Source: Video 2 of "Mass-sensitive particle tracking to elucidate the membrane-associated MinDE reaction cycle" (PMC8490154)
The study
The authors adapt interferometric scattering (iSCAT) microscopy, which images single unlabelled proteins by the light they scatter, to proteins moving on a supported lipid bilayer, and then use it on the E. coli Min proteins.

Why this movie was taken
It belongs to the test of the method on proteins of known mass. No cells and no fluorescence: purified proteins on an artificial bilayer (DOPC/DOPG with 0.01 mol% biotinylated lipid) on glass. Four labelled panels: streptavidin (top left; presumably the divalent linker alone), BSA (top right), protein A (bottom left), aldolase (bottom right). The last three are biotinylated and attached through divalent streptavidin. Grey level is iSCAT contrast after the static background, a running temporal median, is divided out; a protein is expected as a dark spot. Videos were saved at 200 Hz, 84.4 nm per pixel; the printed clock runs from 0.00 to 1.00 s over 101 frames, about 10 ms apart. No scale bar is visible in the frames seen.

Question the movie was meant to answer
Can single unlabelled proteins be seen on a bilayer, and how do spot appearance and movement compare between the four samples?

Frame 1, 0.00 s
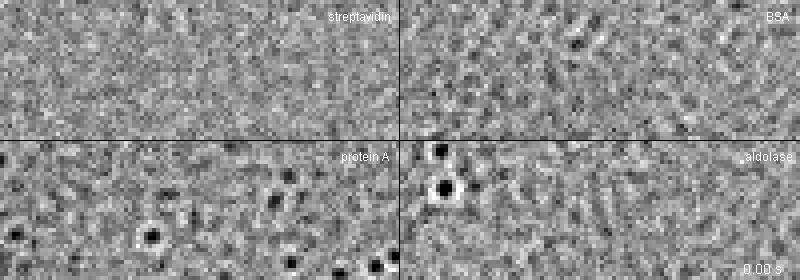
Each panel is a fluid lipid bilayer on glass, with a few biotinylated lipids serving as anchors. Divalent streptavidin can hold a biotin lipid with one site and a biotinylated protein with the other, so the lipid should carry its cargo along by two-dimensional diffusion. The membrane anchor largely sets the drag, while the protein's polarizability, roughly proportional to its mass, sets how strongly it scatters. The movie therefore asks whether single complexes rise above noise, and whether contrast tracks mass while they wander.

At this instant the samples differ sharply. Protein A shows about eight compact dark spots, the strongest ringed by a bright halo as expected for the interference image of a point scatterer. Aldolase, a tetramer of about 160 kDa, shows two strong spots close together. BSA gives at most one faint candidate in an uneven background, and streptavidin, near 55 kDa, gives nothing clearly above noise.

Mass alone does not explain this: protein A is lighter than BSA, so its strong spots may be complexes with several streptavidins or clusters, or BSA may simply be sparse here. Because the running median removes stationary scatterers, these spots are probably mobile or newly arrived, but one frame cannot show movement.

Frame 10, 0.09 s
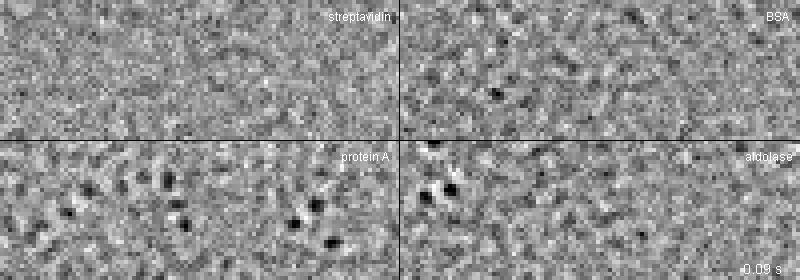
The protein complexes are diffusing laterally in the bilayer, which confirms that these are mobile scatterers. In protein A, one strong complex stays intact over several steps as it drifts out of view at the lower edge, while another stays near mid-panel for about 70 ms. Such a spread fits Brownian chance, but could also reflect different numbers of lipid anchors.

In aldolase, the darkest complex steps about 0.1 to 0.2 µm per 10 ms at first, then shifts roughly 0.5 µm in 20 ms (0.04 to 0.06 s). Its mean squared displacement over this interval gives about 1 µm²/s, lipid-like diffusion, though ten frames leave a wide error. A third, weaker complex wanders beside it; by 0.09 s two spots lie close together, with overlapping interference halos that distort their contrast and make their identities uncertain. Nothing shows binding.

BSA offers brief dark candidates, including one compact spot now, but no secure track. Streptavidin still shows none, consistent with a low-mass linker near or below the noise.

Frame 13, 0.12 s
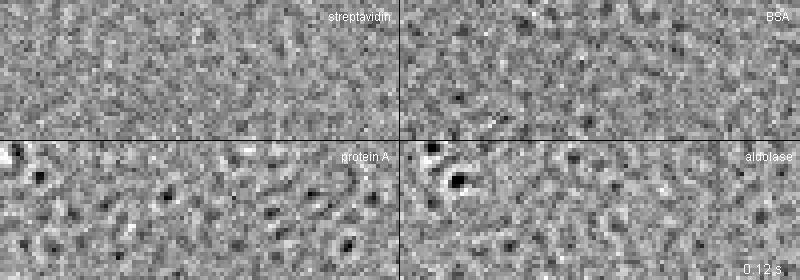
The protein complexes keep diffusing, and their steps differ widely within one sample. In protein A, a strong complex low in the panel moves under 0.1 µm between 0.10 and 0.12 s, while one near the middle shifts roughly 0.2 µm per 10 ms and loses about a third of its contrast. Others fade or cannot be matched between frames, so the visible number is not a reliable count.

In aldolase, the complex at the upper edge stays nearly fixed for about 30 ms, perhaps held by extra lipid anchors or briefly pinned, or by chance. Nearby, a very dark complex at 0.10 s gives way to a faint, elongated pair, then a dark one reappears about 0.6 µm away. A protein's mass would not change so fast; motion during exposure and overlapping interference patterns probably alter the contrast, and identity is uncertain.

BSA's compact spot is gone by the next frame, and streptavidin shows only isolated, weak single-frame candidates: neither yields a track.

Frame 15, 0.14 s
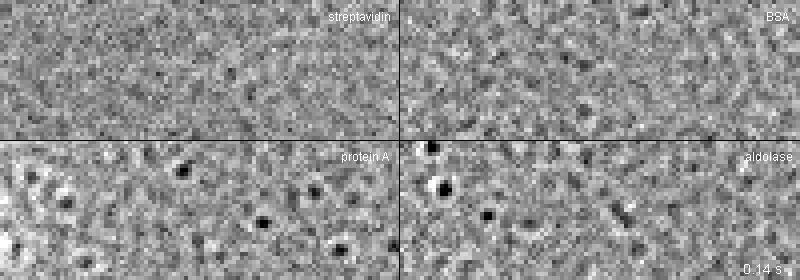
The protein A complexes keep diffusing with their lipid anchors. One toward the right stays within about 0.1 µm over 20 ms, while the strong one below it takes a short step, then one near 0.2 µm. Another apparently covers about 0.5 µm in 10 ms, then only 0.1 µm. Such unequal steps are normal for Brownian motion, though crowding makes the long match uncertain. Near mid-panel, two faint spots at 0.12 s give way to one compact, dark complex, more likely through changing blur or interference than through joining.

In aldolase, the complex at the upper edge still holds nearly still, now for about 50 ms, making extra anchors or pinning more plausible. Its neighbour shifts roughly 0.2, then 0.1 µm. A new dark complex appears at 0.13 s and stays put; landing and diffusion from nearby are both possible. Another is compact, then streaked, probably by motion during exposure.

BSA shows faint transient candidates; streptavidin yields no track.

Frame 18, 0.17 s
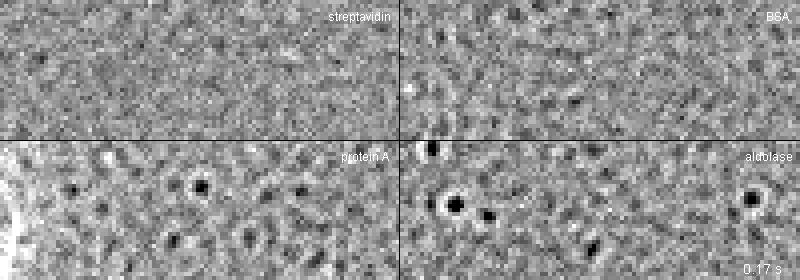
The anchored complexes keep diffusing, and aldolase now separates mobile from held ones most clearly. The complex at the upper edge and the one that appeared at 0.13 s both stay within about a pixel, while the dark complex between them steps roughly 0.2, 0.3, then under 0.1 µm. Fluid lipid lies close by, so extra biotin-lipid anchors or local pinning is more likely than a generally stiff membrane. A strong complex farther away becomes compact only at 0.17 s; it may have landed, or slowed enough to be imaged sharply.

In protein A, two complexes come within about 0.5 µm at 0.16 s, but no close pair remains 10 ms later, so this is probably a chance encounter without lasting binding. Another takes steps near 0.2 µm while its contrast fluctuates. The left margin brightens steadily from 0.14 to 0.17 s; a large scatterer drifting just outside the field or uneven background division could cause this, and either makes contrast there a poor mass guide.

BSA gives compact candidates at 0.15 and 0.16 s, which cannot be linked securely; streptavidin still gives no track.

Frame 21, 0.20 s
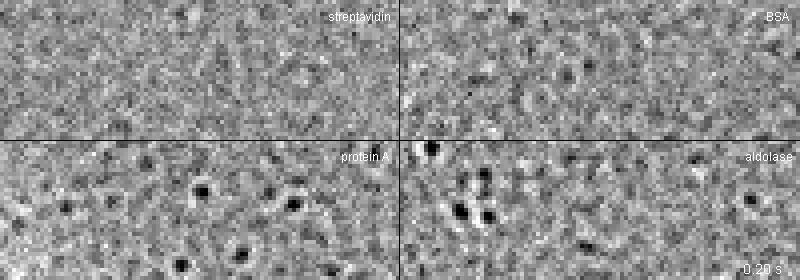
In aldolase, one mobile complex passes a held one without binding. The mobile complex steps roughly 0.3, 0.15 and 0.2 µm, closing the gap from about 0.8 to 0.5 µm by 0.19 s before backing off to about 0.6 µm. The held complex stays within about a pixel and keeps its contrast to within the noise, so nothing suggests that it gains or loses mass in the encounter. The distant complex also holds still, favouring arrest or landing over a chance slow step. Another dark complex appears only at 0.18 s, too briefly to separate fast diffusion from brief landing.

In protein A, one complex drifts about 0.4 µm over 30 ms in short steps, while another jumps roughly 0.4 µm, then only 0.1 µm. A third shortens its steps from about 0.2 to 0.1 µm as it darkens, suggesting that slower motion within the exposure sharpens contrast.

BSA shows weak candidates but no track; streptavidin shows none.

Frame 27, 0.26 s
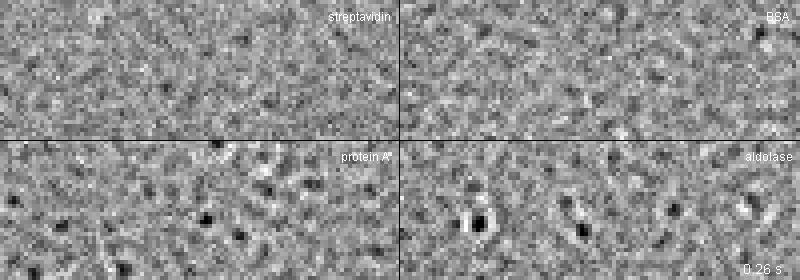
Two of the three held aldolase complexes now leave their sites, while the third stays. The one at the upper edge is missing at 0.22 s, and a much fainter spot lies about 0.4 µm away. This could be release from a temporary pinning site followed by fast, blurred diffusion, or detachment, but the link is uncertain. The one that appeared at 0.13 s fades over about 30 ms, largely in place, and is gone by 0.25 s. The distant one keeps its site through 0.26 s, weaker but still distinct after about 100 ms. A running median gradually absorbs anything stationary, so fading alone cannot show that protein left the membrane; yet it did not erase this complex in a similar time.

Their mobile neighbour keeps its contrast, stepping about 0.4 µm, then 0.15 to 0.2 µm per 10 ms. By 0.26 s it lies near the faded complex's site; binding is not shown.

In protein A, the mid-panel complex stays within about 0.1 µm until 0.23 s, then shifts nearly 0.4 µm, so slow spells need not mean permanent pinning. Another diffuses in steps of 0.1 to 0.2 µm.

BSA and streptavidin still yield no secure tracks.

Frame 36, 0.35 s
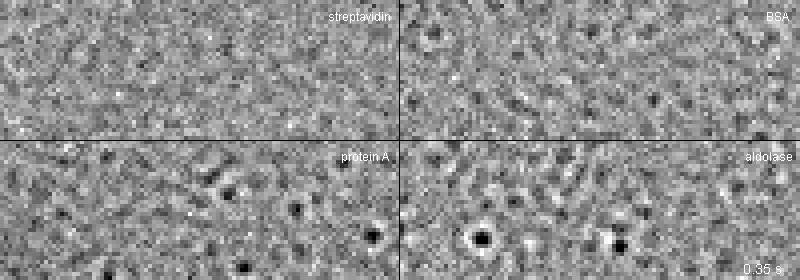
One aldolase complex stays on the membrane throughout, wandering without leaving. The darkest complex steps about 0.1 to 0.3 µm per 10 to 20 ms, yet ends only about 0.3 µm from its start with its contrast largely intact, as expected for one slowly diffusing particle. Multiple lipid anchors or a small cluster could slow it, but this stretch alone cannot tell. The distant held complex darkens again at its old site at 0.28 s and is lost only after 0.30 s, so it was held for at least 130 ms. Free lipid-like diffusion would carry it about 0.7 µm in that time, so it was probably pinned or multiply anchored.

In protein A, two complexes stay 0.7 to 0.9 µm apart from 0.29 to 0.33 s, then the pair is lost: nearby diffusion, not evidence of binding. An exceptionally strong scatterer at the upper edge at 0.28 s is gone 10 ms later, probably an aggregate passing by or briefly touching down.

BSA gives its best link yet, one spot that stays within about 0.1 µm from 0.26 to 0.28 s. Its coarser speckle than streptavidin's may include blurred, weakly scattering complexes; streptavidin still gives no track.

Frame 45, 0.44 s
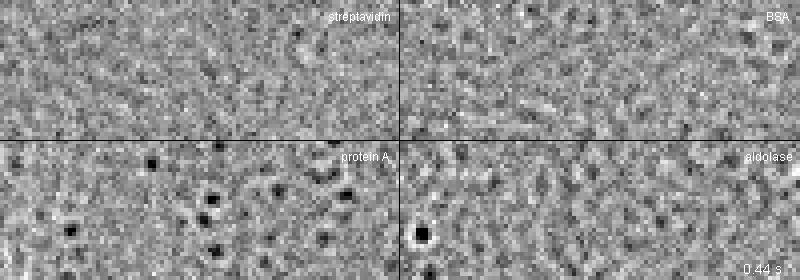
The darkest aldolase complex now travels, so its earlier wandering was not caging. It ends about 1.3 µm from its 0.35 s position, its steps growing from 0.1 to 0.2 µm to roughly 0.3 µm between 0.41 and 0.43 s. This stretch gives 1 to 2 µm²/s, close to lipid diffusion, which weakens my earlier reading of a slow, multiply anchored complex. It fades and streaks at 0.40 s, then lies about 0.7 µm from another strong complex at 0.41 s and moves on. Its contrast recovers, so blur or overlapping interference is likelier than mass loss.

In protein A, two complexes repeatedly appear 0.4 to 0.6 µm apart near mid-panel, with one strong spot at 0.40 s and two again by 0.41 s. They may briefly be unresolved, but a molecular bond cannot span that gap. Two other complexes barely move from 0.41 s.

Streptavidin gives its first plausible link, faint spots 0.2 µm apart at 0.40 and 0.41 s, still near noise; BSA gives no secure track.

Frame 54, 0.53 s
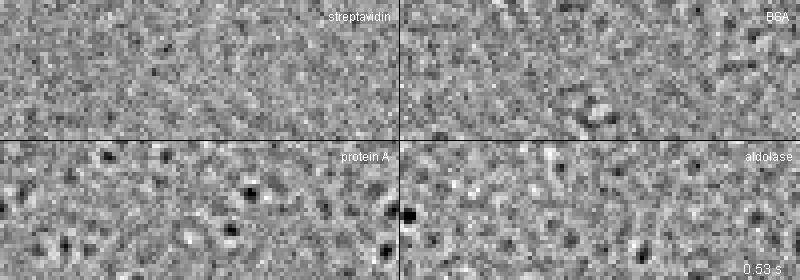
The darkest aldolase complex slows again but stays mobile. It steps about 0.1 to 0.15 µm per 10 to 20 ms until 0.48 s, moves roughly 0.3 µm by 0.50 s, then resumes short steps, ending about 0.4 µm from its 0.44 s position. From 0.12 to 0.48 s its mean squared displacement gives about 1.2 µm²/s, somewhat below the 2 to 3 µm²/s reported for a lipid dye in another supported bilayer (PMC4704007). Its slow and fast spells therefore fit one Brownian particle; changing anchor number is possible but not needed. The edge of view now crops it, so its contrast there says little about mass. Other aldolase complexes sharpen together at 0.47 to 0.48 s, some barely moving, but cannot be followed securely.

In protein A, one complex low in mid-panel stays within about 0.1 µm from 0.44 to 0.48 s, then probably moves off in steps of 0.1 to 0.2 µm and darkens by 0.52 s. Temporary pinning could explain this, with the running median weakening it while it was still.

BSA shows compact single-frame spots at 0.48 s and streptavidin one faint patch; neither gives a secure track.

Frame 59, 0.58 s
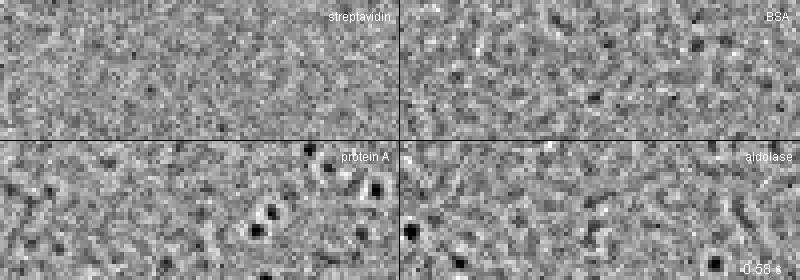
The protein A complexes show that two neighbours can drift together without being joined. Two mid-panel complexes stay 0.5 to 0.6 µm apart from 0.54 to 0.58 s while both shift roughly 0.4 µm the same way. A third nearby barely moves, arguing against bulk membrane flow, so this is probably chance; a direct molecular bond cannot span the gap. The third vanishes at 0.58 s, through fast blurred motion or unbinding. Another complex, nearly still until 0.55 s, steps about 0.25 µm twice as it sharpens.

In aldolase, the darkest complex wanders partly out of view and returns with full contrast, so cropping, not mass loss, dimmed it. A second steps 0.2 to 0.5 µm per 10 ms before its track is lost. A third, compact from 0.55 to 0.57 s, gives way to a long dark streak, probably from fast motion during the exposure.

BSA and streptavidin still show only unlinked candidates.

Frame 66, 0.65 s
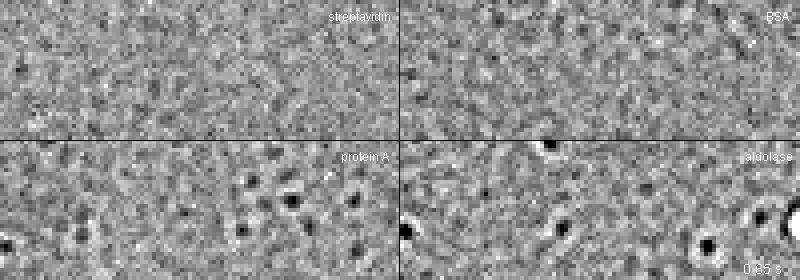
The aldolase complexes keep diffusing, and three can now be followed. The darkest stays near the edge of view, stepping 0.05 to 0.2 µm and ending partly cropped. A second stays close to one place from 0.59 to 0.62 s apart from a 0.3 µm excursion at 0.61 s, then steps about 0.2, 0.2 and 0.6 µm; it streaks faintly at 0.64 s and is dark again at 0.65 s, so the dimming is more likely blur than lost mass. A third fades at 0.62 s and also recovers, within steps of about 0.1 to 0.3 µm.

From 0.61 s a very strong bright object with a dark rim holds its place at the right edge. A vesicle or aggregate scattering in a different phase could explain it, as could a large stationary scatterer leaving its imprint in the running median.

Few protein A complexes are strong at 0.59 and 0.64 s, two or three against five on average. Chance fluctuation of independently diffusing, blurring particles accounts for dips of this size, so they do not indicate simultaneous unbinding. The drifting pair is lost by 0.59 s, consistent with chance proximity. BSA and streptavidin yield no secure tracks.

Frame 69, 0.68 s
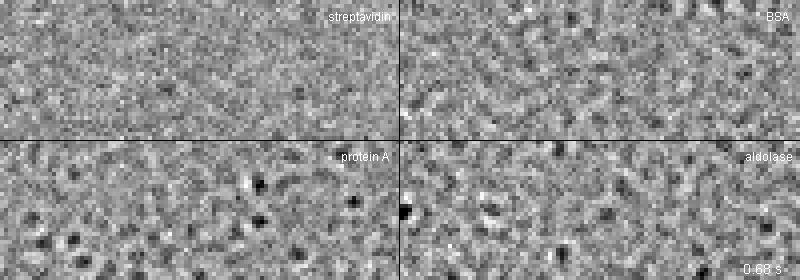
The protein complexes keep diffusing laterally, and the abrupt loss of the large scatterer beside the aldolase field shows that it was transient. It is gone by 0.66 s after about 50 ms in one place, with no dark spot left behind. A vesicle or aggregate that briefly touched down is now the likelier reading, although a running median can also switch suddenly.

The neighbouring aldolase complex stays on the membrane, stepping about 0.3, 0.3 and 0.2 µm but ending only about 0.2 µm from its start. It is smeared at 0.66 s, round and dark at 0.67 s, then weaker, so its contrast follows motion more than mass. Another strong one blurs as it nears the lower edge. The darkest, long-followed complex remains half cropped at the left edge and moves along it by about 0.1 to 0.2 µm per 10 ms.

In protein A, two mid-panel complexes slow to 0.1 µm steps or less about 0.8 µm apart, while another between 0.65 and 0.66 s becomes a streak, probably from fast motion. Several spots replace one complex at 0.68 s; arrival of neighbours is as plausible as dissociation. BSA and streptavidin give no secure tracks.

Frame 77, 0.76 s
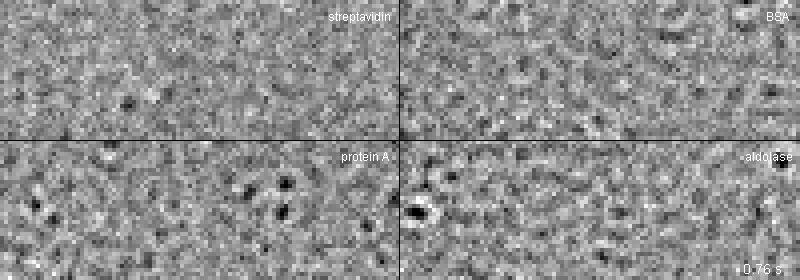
The darkest aldolase complex, followed since the start, comes back into full view and still diffuses about as fast as lipid. It stays cropped at the panel's left edge until 0.72 s without being lost, then moves by 0.2 to 0.3 µm per 10 ms, roughly 1 µm²/s as before. One complex has therefore stayed bound for about 0.76 s. Its core is clipped to black, so its true contrast cannot be read, but it may carry several tetramers. Since drag comes mainly from the viscous membrane, added protein in the water above would slow it little if it has few lipid anchors. It is round at 0.73 and 0.75 s but stretched at 0.74 and 0.76 s, as blur would produce.

Another aldolase complex holds within a pixel from 0.69 to 0.73 s and is gone by 0.74 s, too abruptly for gradual median absorption alone. Escape with blurred motion and unbinding both fit.

In protein A, one complex moves under 0.2 µm from 0.69 to 0.72 s, then is lost. Elsewhere a pair stays 0.5 to 0.7 µm apart for 30 ms, too far for direct binding.

Streptavidin gives one compact spot at 0.76 s, unlinked; BSA gives no secure track.

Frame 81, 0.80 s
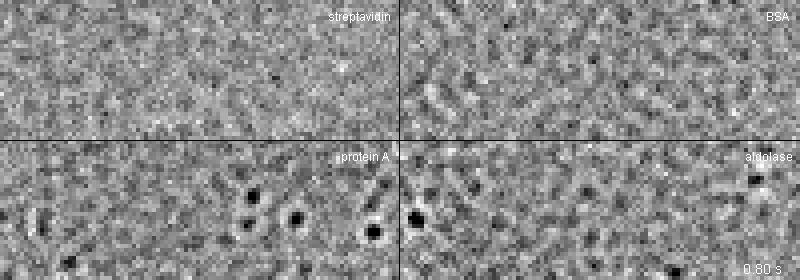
The long-followed aldolase complex stays on the membrane but takes shorter steps, about 0.1 to 0.2 µm per 10 ms. This brief stretch implies roughly 0.4 µm²/s, below its earlier average near 1.2 µm²/s; four steps are too few to tell chance from extra anchors. It is a weak streak along one direction at 0.77 s, stretched along another at 0.78 s, and round and dark at 0.79 s, supporting changing motion blur rather than changing mass. Another complex drifts inward from the upper corner, is unclear at 0.79 s and reappears about 0.4 µm from its 0.78 s position.

In protein A, one mid-panel complex keeps to steps near 0.1 to 0.2 µm and becomes round and dark. Beside it, three spots give way to one at 0.79 s and two, 0.6 µm apart, at 0.80 s. Blur and brief overlap explain this without binding or unbinding, though identities are uncertain.

Streptavidin's spot vanishes within 10 ms, and BSA's compact spot at 0.79 s cannot be linked.

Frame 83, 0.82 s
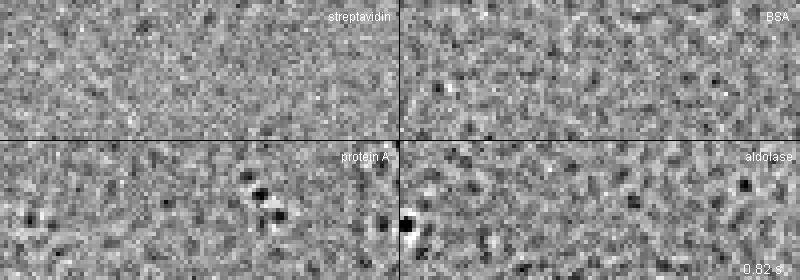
The complexes keep diffusing, and contrast again often follows speed. In aldolase, the long-followed dark complex drifts back toward the panel's left edge in steps of about 0.1 and 0.2 µm, staying very dark until the edge crops it. Another steps about 0.2, then under 0.1 µm. Near the lower edge, one complex holds still until 0.81 s and is then replaced by a weaker spot about 0.3 µm away, probably the same complex moving and blurring rather than unbinding.

In protein A, the strong complex at the right fades during a 0.3 µm step, then partly regains contrast as it slows to under 0.1 µm, consistent with motion blur. Three complexes line up about 0.5 to 0.6 µm apart: one nearly still, one newly sharpened, and one probably arriving in two 0.2 µm steps as another fades nearby. That spacing rules out direct contact.

BSA's compact spot at 0.82 s cannot be linked; streptavidin gives no track.

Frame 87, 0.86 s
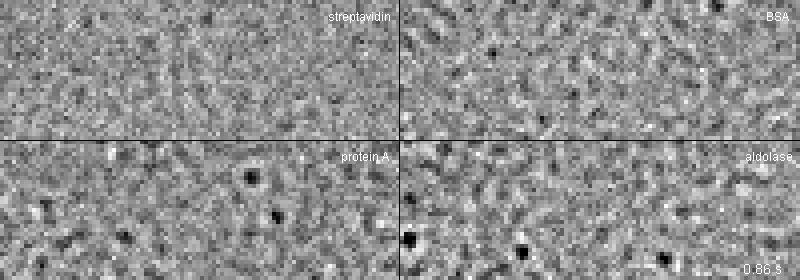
The complexes keep diffusing, and the long-followed dark aldolase complex has a slow spell. It stays within a pixel until 0.84 s, then steps about 0.2 and 0.1 µm and returns fully into view, still very dark. Edge cropping blurs its position, and a spell this short fits Brownian chance as well as extra anchors. Another aldolase complex shifts about 0.4 µm to the lower edge at 0.84 s, is missing at 0.85 s and reappears 0.3 µm away, so it probably left the field briefly and stayed on the membrane. The right-hand one drifts under the printed label and is lost from view by 0.86 s.

In protein A's trio, the outer two complexes end near where they began, while the middle one wanders in steps of 0.1 to 0.3 µm and is gone at 0.86 s. The upper one darkens then, but merging would need a 0.7 µm jump, so blur or unbinding is likelier.

BSA gives its most plausible track: a compact spot at its upper edge can be linked from 0.83 to 0.86 s in steps of about 0.1 to 0.3 µm, as one diffusing complex would move. Streptavidin gives none.

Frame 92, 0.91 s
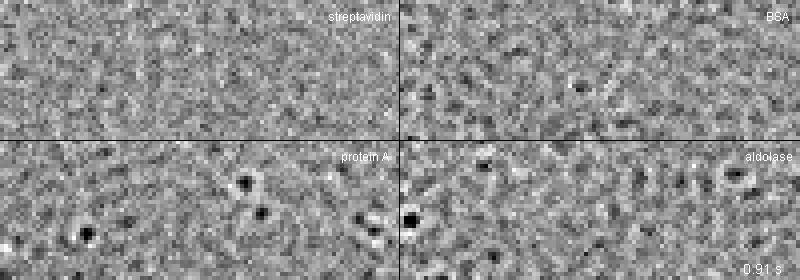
The membrane-bound complexes keep diffusing, and the long-followed dark aldolase complex again looks only moderately slow. Mostly in view, it steps 0.13 to 0.2 µm per 10 ms and ends about 0.4 µm away. That suggests roughly 0.7 µm²/s, within the spread of its earlier stretches, so extra anchors are not needed. Nearby lipid-anchored aldolase behaves differently: of two complexes about 0.6 µm apart at 0.88 and 0.89 s, one hardly moves, then is lost by 0.90 s, while the other moves on and becomes elongated. Unbinding or a fast, blurred escape could explain the loss.

In protein A, the two mid-panel complexes move from about 1.0 to 0.75 µm apart, still far beyond contact. At 0.89 s the upper one appears as two spots 0.4 µm apart, then one again, probably a passing neighbour rather than a complex splitting and rejoining.

BSA's upper-edge complex is still there at 0.87 s, darker but cropped, and is then lost, probably out of view. Another faint candidate stays within about 0.2 µm from 0.86 to 0.88 s. Streptavidin gives no track.

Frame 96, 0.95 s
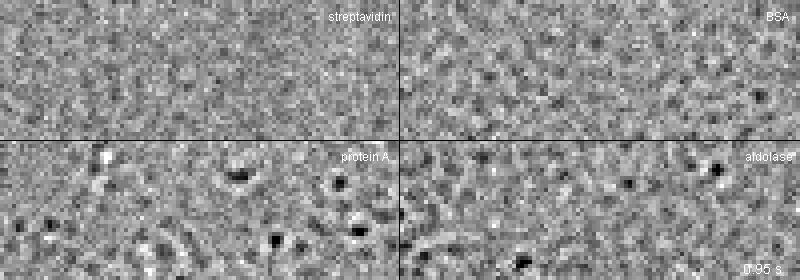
In protein A, the two mid-panel complexes drift apart, which shows that their long proximity was not lasting binding. They go from about 0.75 to roughly 1.5 µm apart as the lower one moves away, stepping about 0.2 µm per 10 ms on average and losing clear contrast at 0.93 s. The upper one is stretched along different directions, as motion or an unresolved neighbour would produce. At the right, two faint spots give way to one strong complex that shifts nearly 0.3 µm while darkening, so displacement between frames does not reliably predict blur within an exposure; joining is possible but unproven.

The long-followed dark aldolase complex keeps stepping about 0.13 to 0.2 µm and is almost wholly cropped by 0.95 s, so it is leaving view rather than visibly unbinding, after nearly a second on the membrane. Two others are sharp at 0.93 s, missing at 0.94 s and possibly back at 0.95 s, 0.4 to 0.5 µm away. Fast, blurred diffusion fits, but replacement by neighbours does too.

BSA shows compact spots at 0.94 s that cannot be linked to one at 0.95 s; streptavidin gives no track.

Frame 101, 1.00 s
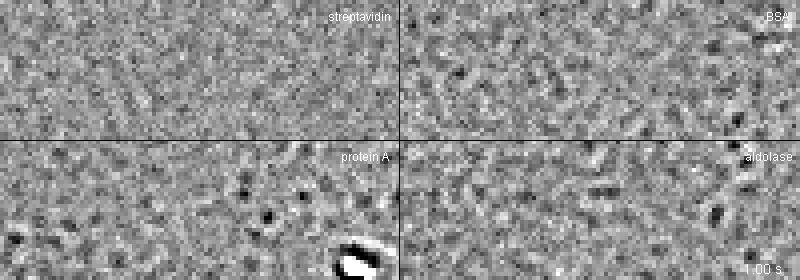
A very strong scatterer of opposite contrast enters the protein A field at its lower edge at 0.97 s, bright with dark rims, and shifts roughly 0.1 to 0.3 µm per 10 ms. That movement argues against a stationary imprint of the running median; it is probably a vesicle or large aggregate, whether in or just above the membrane. The strong complex beside it cannot be separated from its interference pattern after 0.98 s, so neither joining nor unbinding is shown. Another protein A complex keeps a continuous path, stepping 0.1 to 0.3 µm, fading at 0.97 s and then recovering.

In aldolase, one likely track streaks at 0.96 s, is compact from 0.97 to 0.99 s, then streaks again, so fading here is probably blur rather than unbinding.

BSA and streptavidin give no secure track here. Over this second, individual anchored protein A and aldolase complexes are plainly visible, and BSA gives fainter, short-lived dark spots well above streptavidin's background; the lighter protein A outshining BSA suggests clustering or extra streptavidin, so contrast by eye does not rank mass.

